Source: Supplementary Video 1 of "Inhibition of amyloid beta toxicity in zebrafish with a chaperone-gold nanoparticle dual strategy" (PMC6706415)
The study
The authors inject human amyloid beta 42 peptide (Aβ) into the cerebroventricular space of 5-day-old wild-type (AB) zebrafish larvae, follow their behaviour over the next days, and test casein-coated gold nanoparticles given through the heart.

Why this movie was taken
Videos 1-3 are cited together for the larval behaviour test. Larvae kept in a 96-well plate were tapped gently, about once per second; a larva that did not move after five consecutive taps was scored as nonresponsive, and body position (normal horizontal or tilted) was also scored. The frames show one larva in one round well under transmitted light, in a single panel. There is no fluorescent marker, label, clock or scale bar. The caption gives only the video number, so it is unsure whether this larva is an untreated control or was injected with Aβ, at what dose, and on which day it was filmed. Frame interval is not stated.

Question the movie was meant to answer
How does the larva behave when the plate is tapped, and what body position does it hold?

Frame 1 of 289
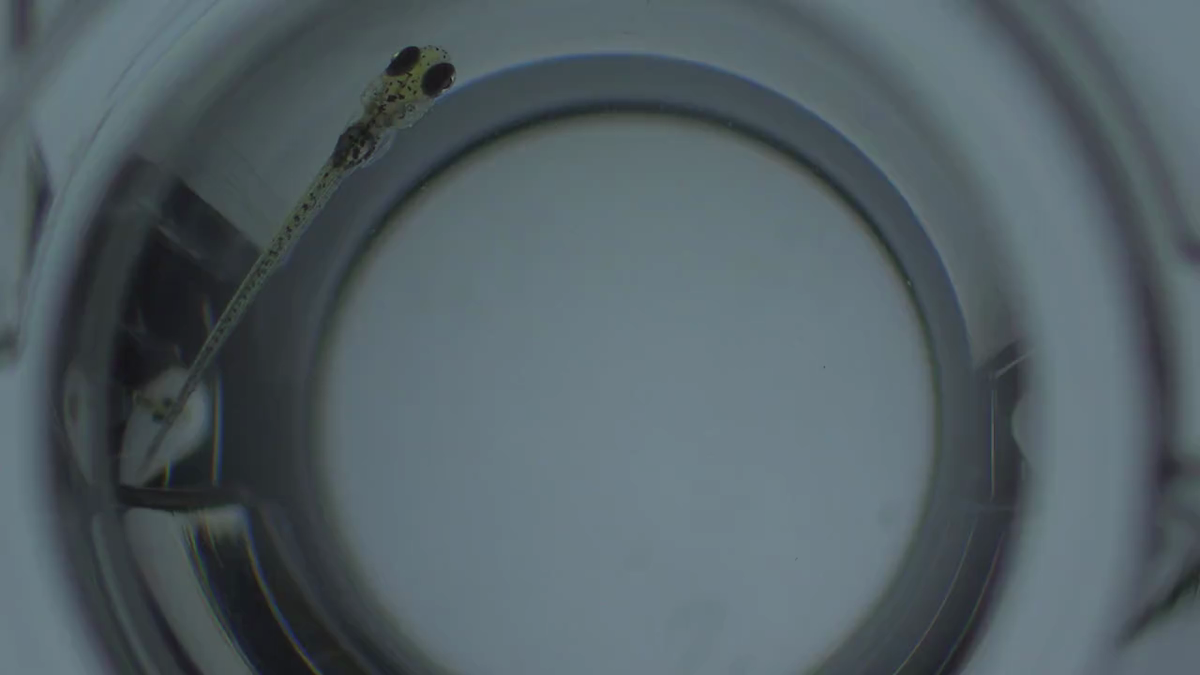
The larva is holding itself upright at the margin of its well, with nothing in this single frame to show whether it is moving. We look down on its back: both pigmented eyes lie on either side of the head, melanophores dot the head and run along the trunk, and the dense pigment behind the head probably covers the swim bladder region. The trunk is straight, with no bend of a turn or swimming stroke, so this fits the normal horizontal position rather than a tilt onto one side.

In zebrafish larvae generally, inner-ear hair cells detect a tap's vibration, with lateral-line hair cells sensing local water movement. Input from the ear reaches Mauthner and related hindbrain neurons, which drive spinal motor neurons so that one side of the trunk contracts in a fast C-bend, followed by swimming. Upright posture depends on the utricle sensing gravity, on vestibular circuits that correct roll through the trunk and fins, and on buoyancy from the swim bladder.

Tapping therefore tests the whole path from sensation to muscle, and Aβ in the brain ventricles could disturb its central part. Stillness here is only a baseline: it could be normal rest between swim bouts or poor responsiveness, and this larva's treatment is unknown.

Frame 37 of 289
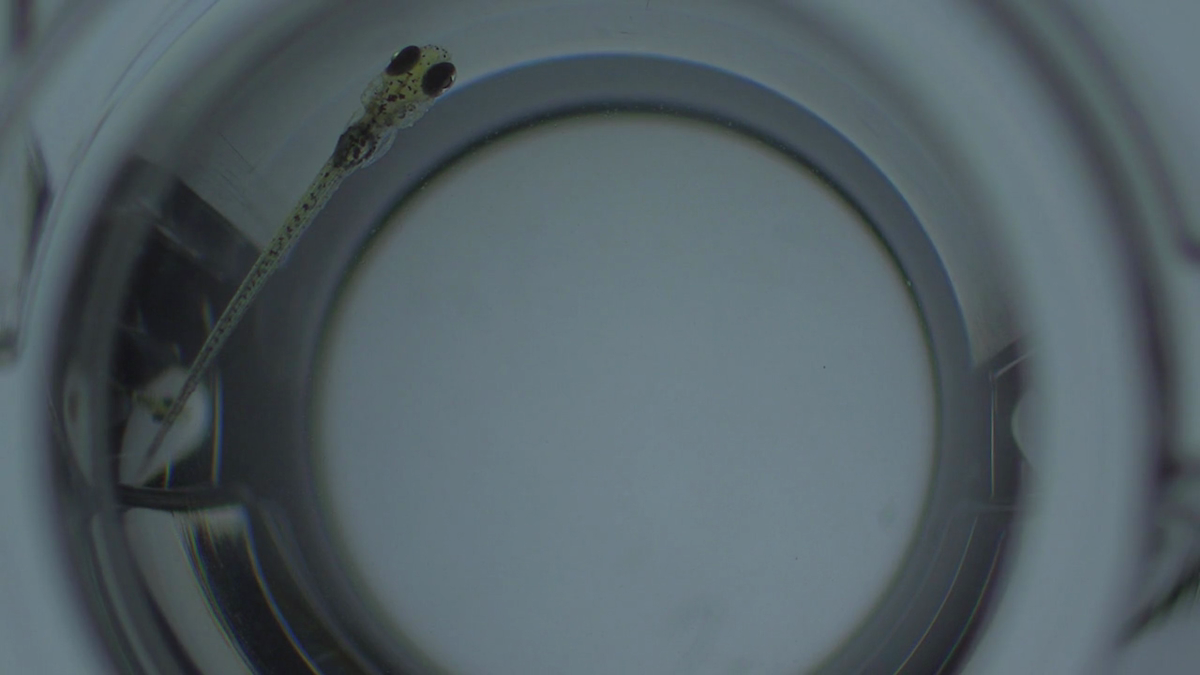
The larva stays at rest and upright throughout this interval: its head, both eyes and straight trunk keep the same place and heading at the well margin, with no C-bend, turn or swim bout. An escape between the sampled moments would almost certainly have left it displaced or pointing elsewhere, so its spinal motor circuits probably drove no propulsive stroke.

This stillness cannot yet be scored as nonresponsiveness. The well shows no jolt that would mark a tap, so the hair cells may not have been stimulated, and with no known frame interval the pause could be short. Healthy larvae of this age also rest between bouts.

The steady back-up view does strengthen the earlier reading of a normal horizontal position. Balance is probably being held by small vestibular corrections, perhaps helped by contact with the well, without visible trunk movement.

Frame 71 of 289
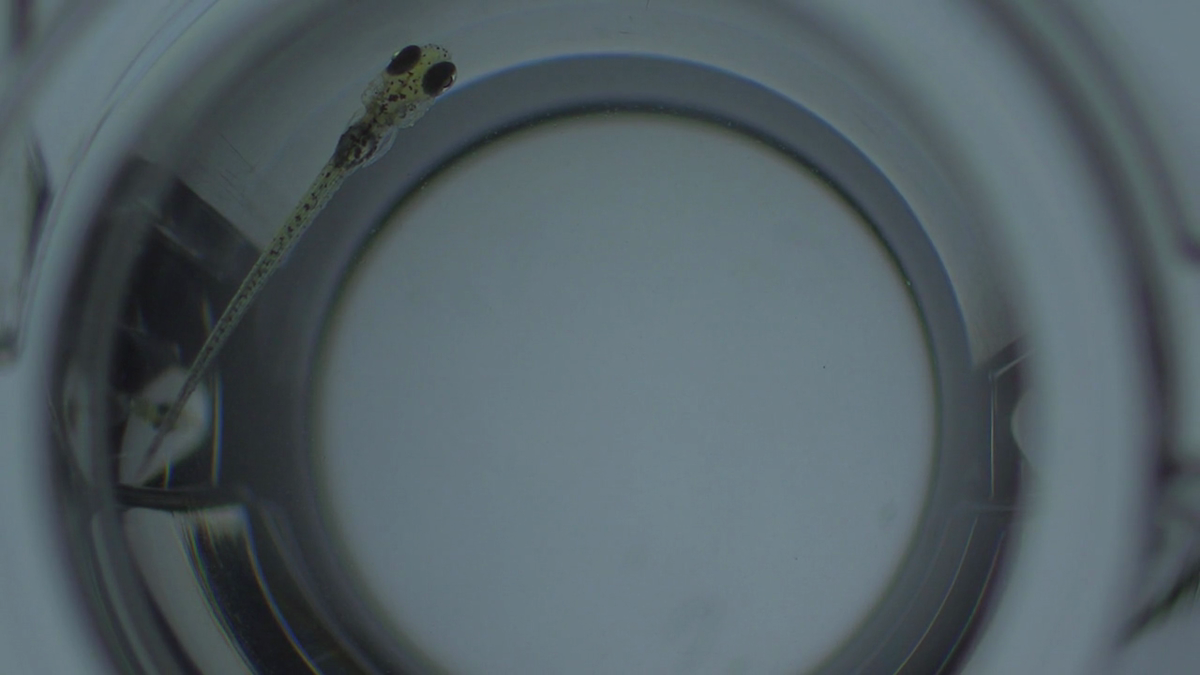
The larva remains at rest and upright: head, eyes and trunk keep their place and heading, and the tail shows no bend that stands out from the small variation between moments. Its axial muscle is producing no visible swim bout or C-bend, and the pectoral fins stay folded against the body, so the horizontal posture is held without a visible fin stroke.

Continued quiet makes this a longer pause than before, but still not a failed response, because no jolt of the well shows that a tap reached the ear. Retained balance argues against gross vestibular failure, though it says little about the Mauthner escape pathway, and support from the well could be helping.

A second, smaller larva's head shows beside this one's tail, with two dark eyes in a pale yellowish head, probably an animal in the next well seen through the wall. It shifts and comes back around frames 66-69 while this larva and the well hold still, so it cannot be a passive reflection of this resting body. That animal moves spontaneously where this one rests, although such a short rest is normal in healthy larvae.

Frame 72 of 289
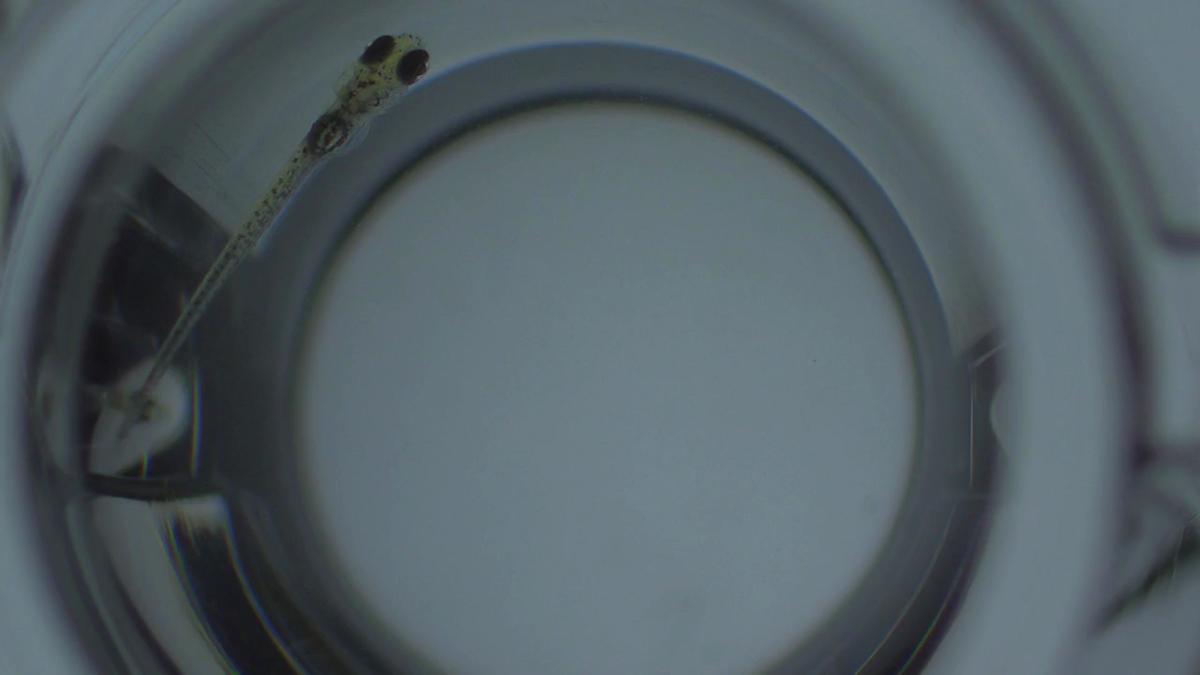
The larva is probably receiving its first visible mechanical stimulus: the whole well jolts sideways in a single frame step and the animal is carried along with it, still straight and back-up. Head, trunk and tail shift together, in roughly the same direction and by a similar distance as the nearby well wall, so this is passive displacement, not a swim stroke. A tap is the likely cause, though repositioning of the plate could look the same.

Such acceleration should deflect inner-ear hair cells and excite the Mauthner pathway. In other studies, fast C-bends begin within about 15 milliseconds and slower startle responses within tens of milliseconds. With an unknown frame interval, the absence of a bend here may simply precede the response, so the following frames matter most.

A rounded outline within the pigmented patch behind the head is now clearer, probably the swim bladder seen at a slightly different angle. No lasting roll onto one side is evident.

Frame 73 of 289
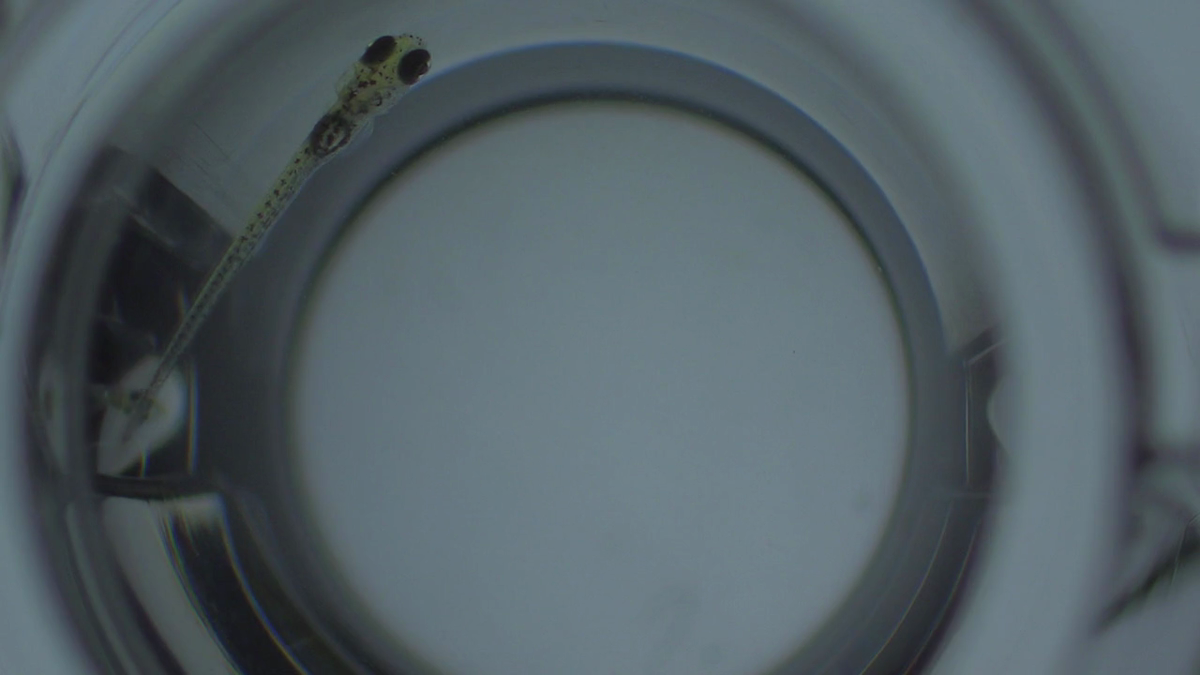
The larva still makes no clear motor response one frame after the probable tap: its trunk stays straight, it keeps its heading, and both eyes remain in view from above. The pectoral fins still lie close to the trunk, although their edges are too faint to exclude the start of a movement. The upper part of the well is almost still again, so the main acceleration is already over and the larva has been carried passively.

Parts of the well seem to shift in opposite directions, but the jolt was probably recorded at slightly different instants in different parts of the picture, so this is not good evidence that the plate tilted. The stimulus to the ear is best read as a brief shake, with any tilt for the utricle unproven.

No large axial muscle contraction has followed that we can see. The response could still be to come if the frames are closely spaced, or a brief bend could have fallen between them. A subthreshold tap, or a block anywhere from hair cell to muscle, would look the same, and one missed response would not be the five-tap criterion.

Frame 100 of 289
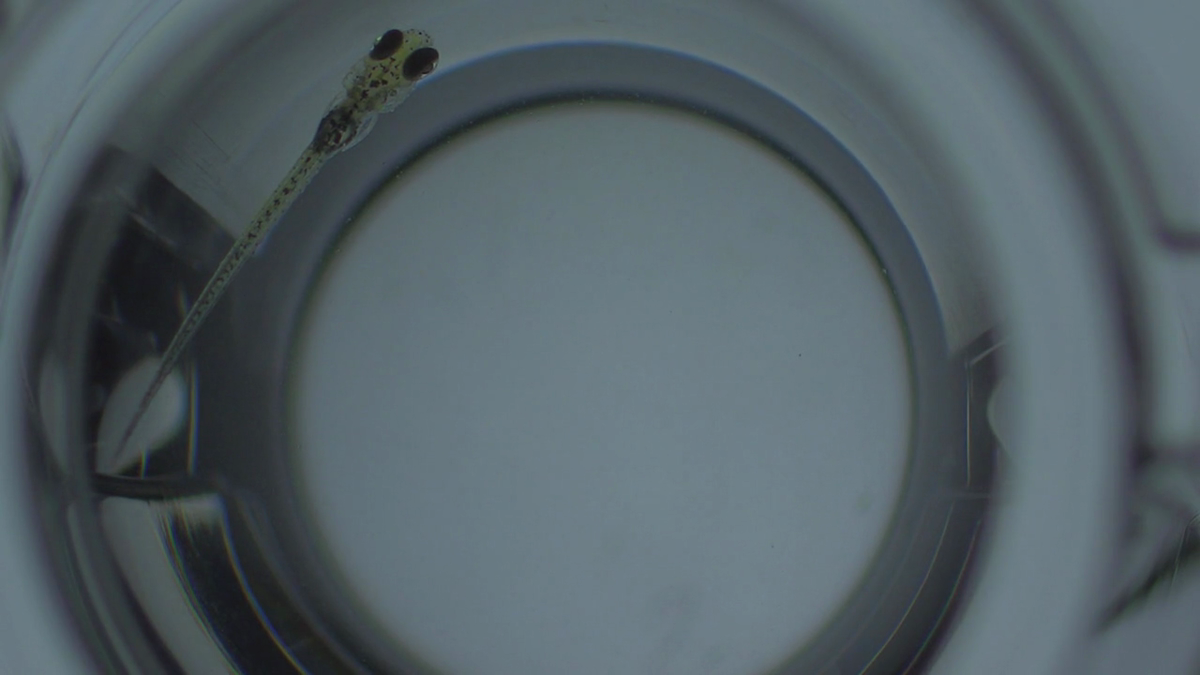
The larva answers the probable tap with its pectoral fins: about two frames after the jolt both fins swing out from the body together, and by frame 76 they are folded again. As they close, the larva moves forward by about 1% of its body length while the well holds still, and the rear trunk shows a slight, brief sideways bend that may be partly optical. It makes no C-bend, large turn or sustained swim, then rests again.

This is probably an active stroke, because the well was nearly still when both fins opened and the body then advanced. In other larvae, paired fin abduction is typically the first action of long-latency startles, which weaker stimuli evoke, while fins stay folded in the fast Mauthner-type startle [PMC3281131]. A weak, incomplete startle or a balance correction could both explain it. Either way, sensation, hindbrain or spinal drive to the fins and fin muscle are working at least in part.

The eyes also move. They turn within a few frames of the jolt, then one swings about 10 degrees at frame 86 with a smaller opposite turn of the other, a rapid saccade-like movement with the head at rest. The neighbouring larva's head turns away by frame 74 and is gone by 75, so the tap was probably strong enough to startle another animal. Both eyes remain visible from above, and horizontal posture holds.

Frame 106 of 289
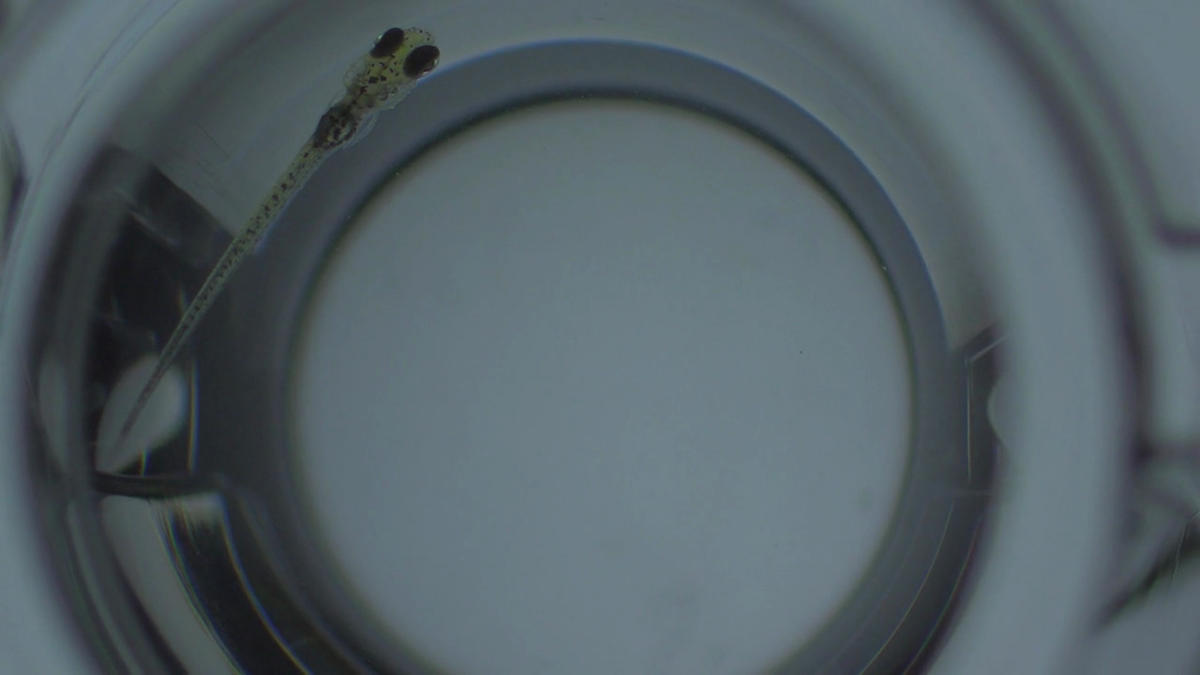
The larva probably receives a second tap and this time gives no visible answer. The well rocks slightly one way, swings back past its resting place for about three frames, then settles. The larva is carried along with its head, trunk and tail in step, its pectoral fins stay folded, and its eyes keep their angle in the head, so the movement is passive.

This jolt starts about 29 frames after the first. That spacing would match the protocol's one tap per second at roughly 30 frames per second, although the true frame rate is unknown. At that rate a C-bend could slip between frames, but the swimming that usually follows should have moved the larva.

The second tap displaces the well only about half as far as the first, so a stimulus below threshold is a simple explanation for fins moving at one tap and not at the other. Habituation after the first tap, or chance variation between trials, would look the same. A complete block from ear to muscle is unlikely, because the fins moved after the first tap. Both eyes still show from above, so horizontal posture is kept.

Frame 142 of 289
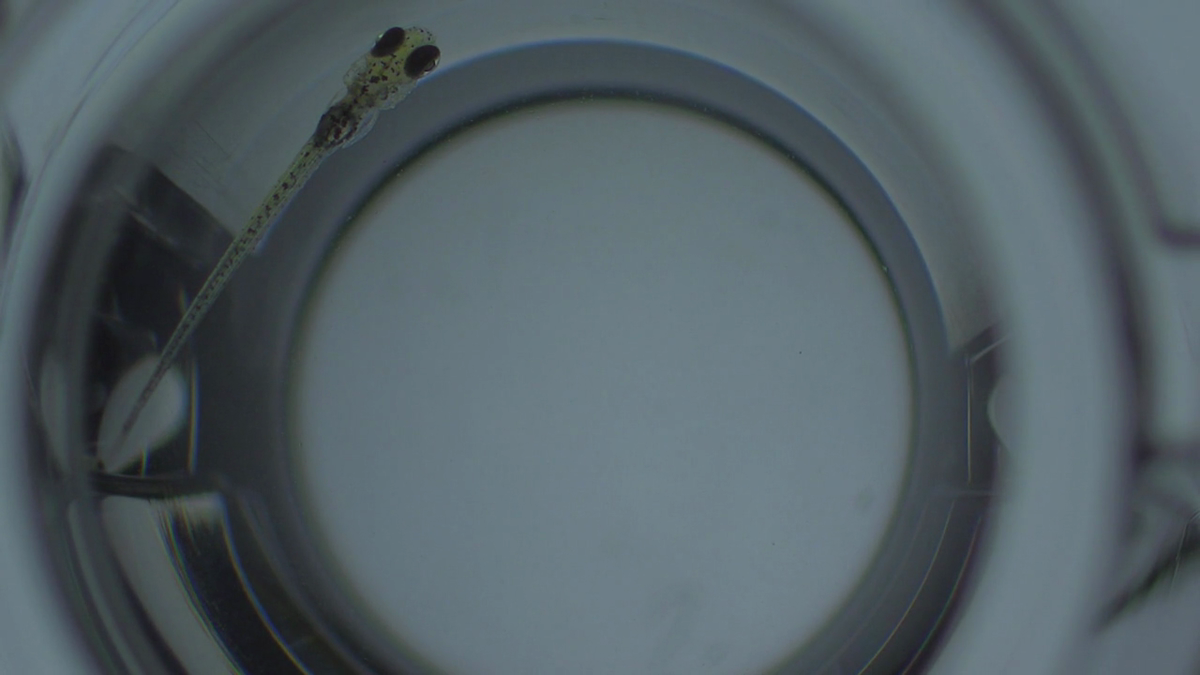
The larva stays at rest and upright after the second probable tap: its head, paired eyes, straight trunk and tail keep their place and heading at every sampled moment, and its pectoral fins stay folded. A delayed response to that tap is now unlikely, since at about 30 frames per second this interval would exceed a second, and a swim bout in that time would probably have displaced the larva.

If the taps keep their spacing, a third was due near frame 130, but the well does not move then. The larva therefore probably had no new stimulus, and the record stays at two probable taps, the first followed by a fin stroke and the second by nothing visible.

The unchanged back-up view shows that the larva keeps its horizontal posture, so gross loss of balance remains unlikely, though contact with the well may help. Weak stimulation and a raised startle threshold remain indistinguishable.

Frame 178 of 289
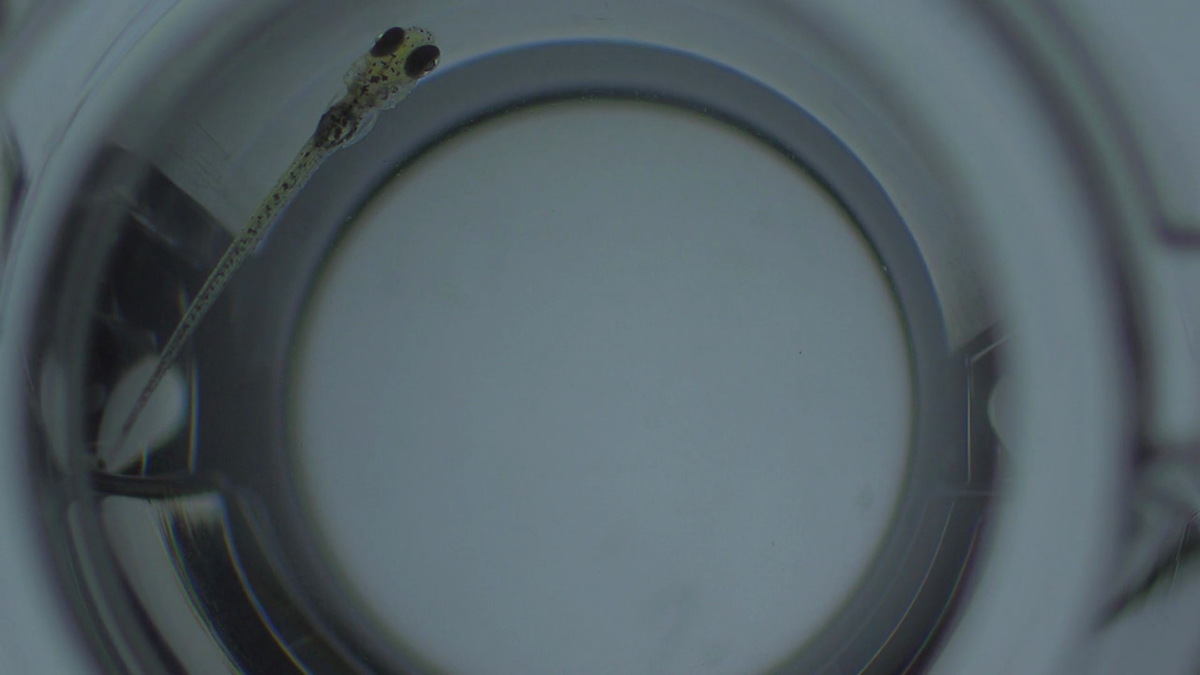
The larva makes no visible movement over this interval: its head, trunk and tail keep the same place and heading at every sampled moment, its pectoral fins stay folded, and the well shows no rocking. Its axial muscles therefore drove no swim bout that displaced it, either spontaneously or in delayed response to the second probable tap.

If the taps kept their roughly 29-frame spacing, another was due near frame 160, but the well does not move then, so tapping was probably irregular or paused. The second tap remains the only one without a visible answer.

Lack of spontaneous swimming adds a little to the picture of low motor activity, but if the rate is near 30 frames per second, the whole record so far is only about six seconds, and healthy larvae can rest that long. Both eyes still show from above, so the larva keeps its horizontal posture.

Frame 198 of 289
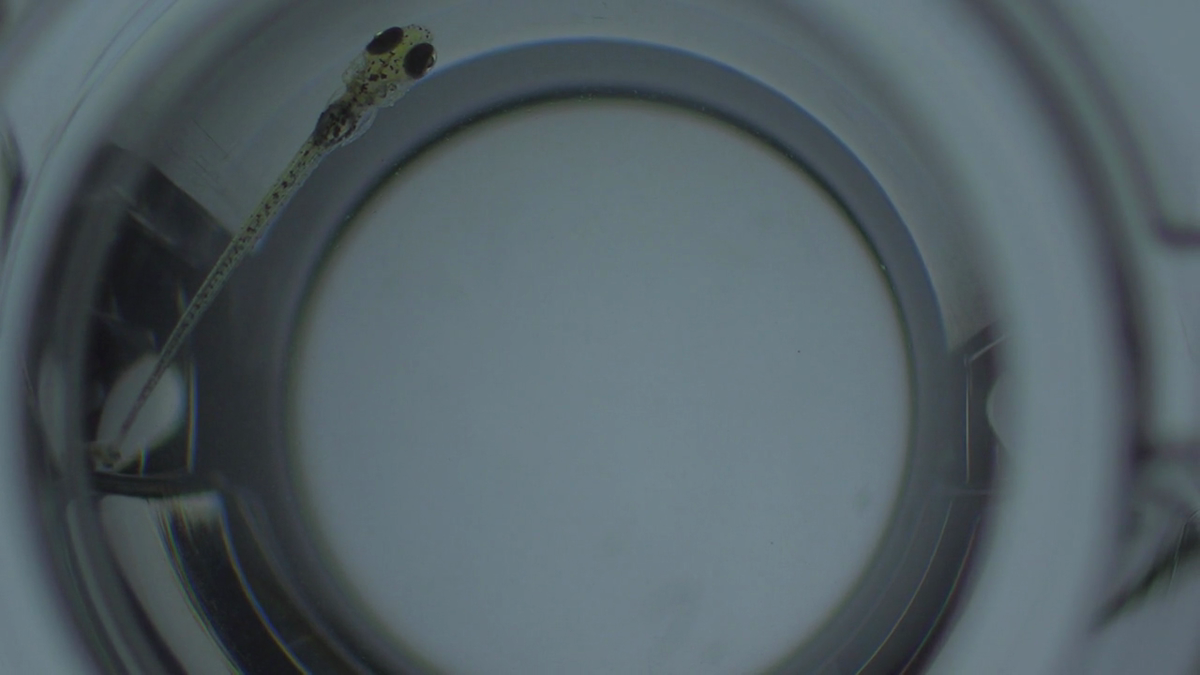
The larva moves its eyes while its trunk and fins stay still. At frames 193-195 both eyes rotate toward the nose, converging by about 24 degrees in all, and hold that angle. The eye muscles and their brainstem drive are therefore working. In other larvae, rapid convergence starts prey hunting and also occurs spontaneously or with looming stimuli [PMC7618497]; here no prey is visible and no hunting swim follows, so its purpose is unknown. The well also shifts slightly over these frames, so a response to that disturbance is possible.

The larva makes no swim bout, C-bend or turn, and its pectoral fins stay folded. The small shift of the head is close to that of the well, so it is mostly passive.

The speckled patch that comes into view beside the tail tip carries a pair of dark eyes. It is probably the neighbouring larva's head again, moving into view past the wall while this larva stays still. Another tap would have been due near frame 188 on the earlier spacing, but no abrupt jolt is visible. Both eyes remain on either side of the head, so horizontal posture is kept.

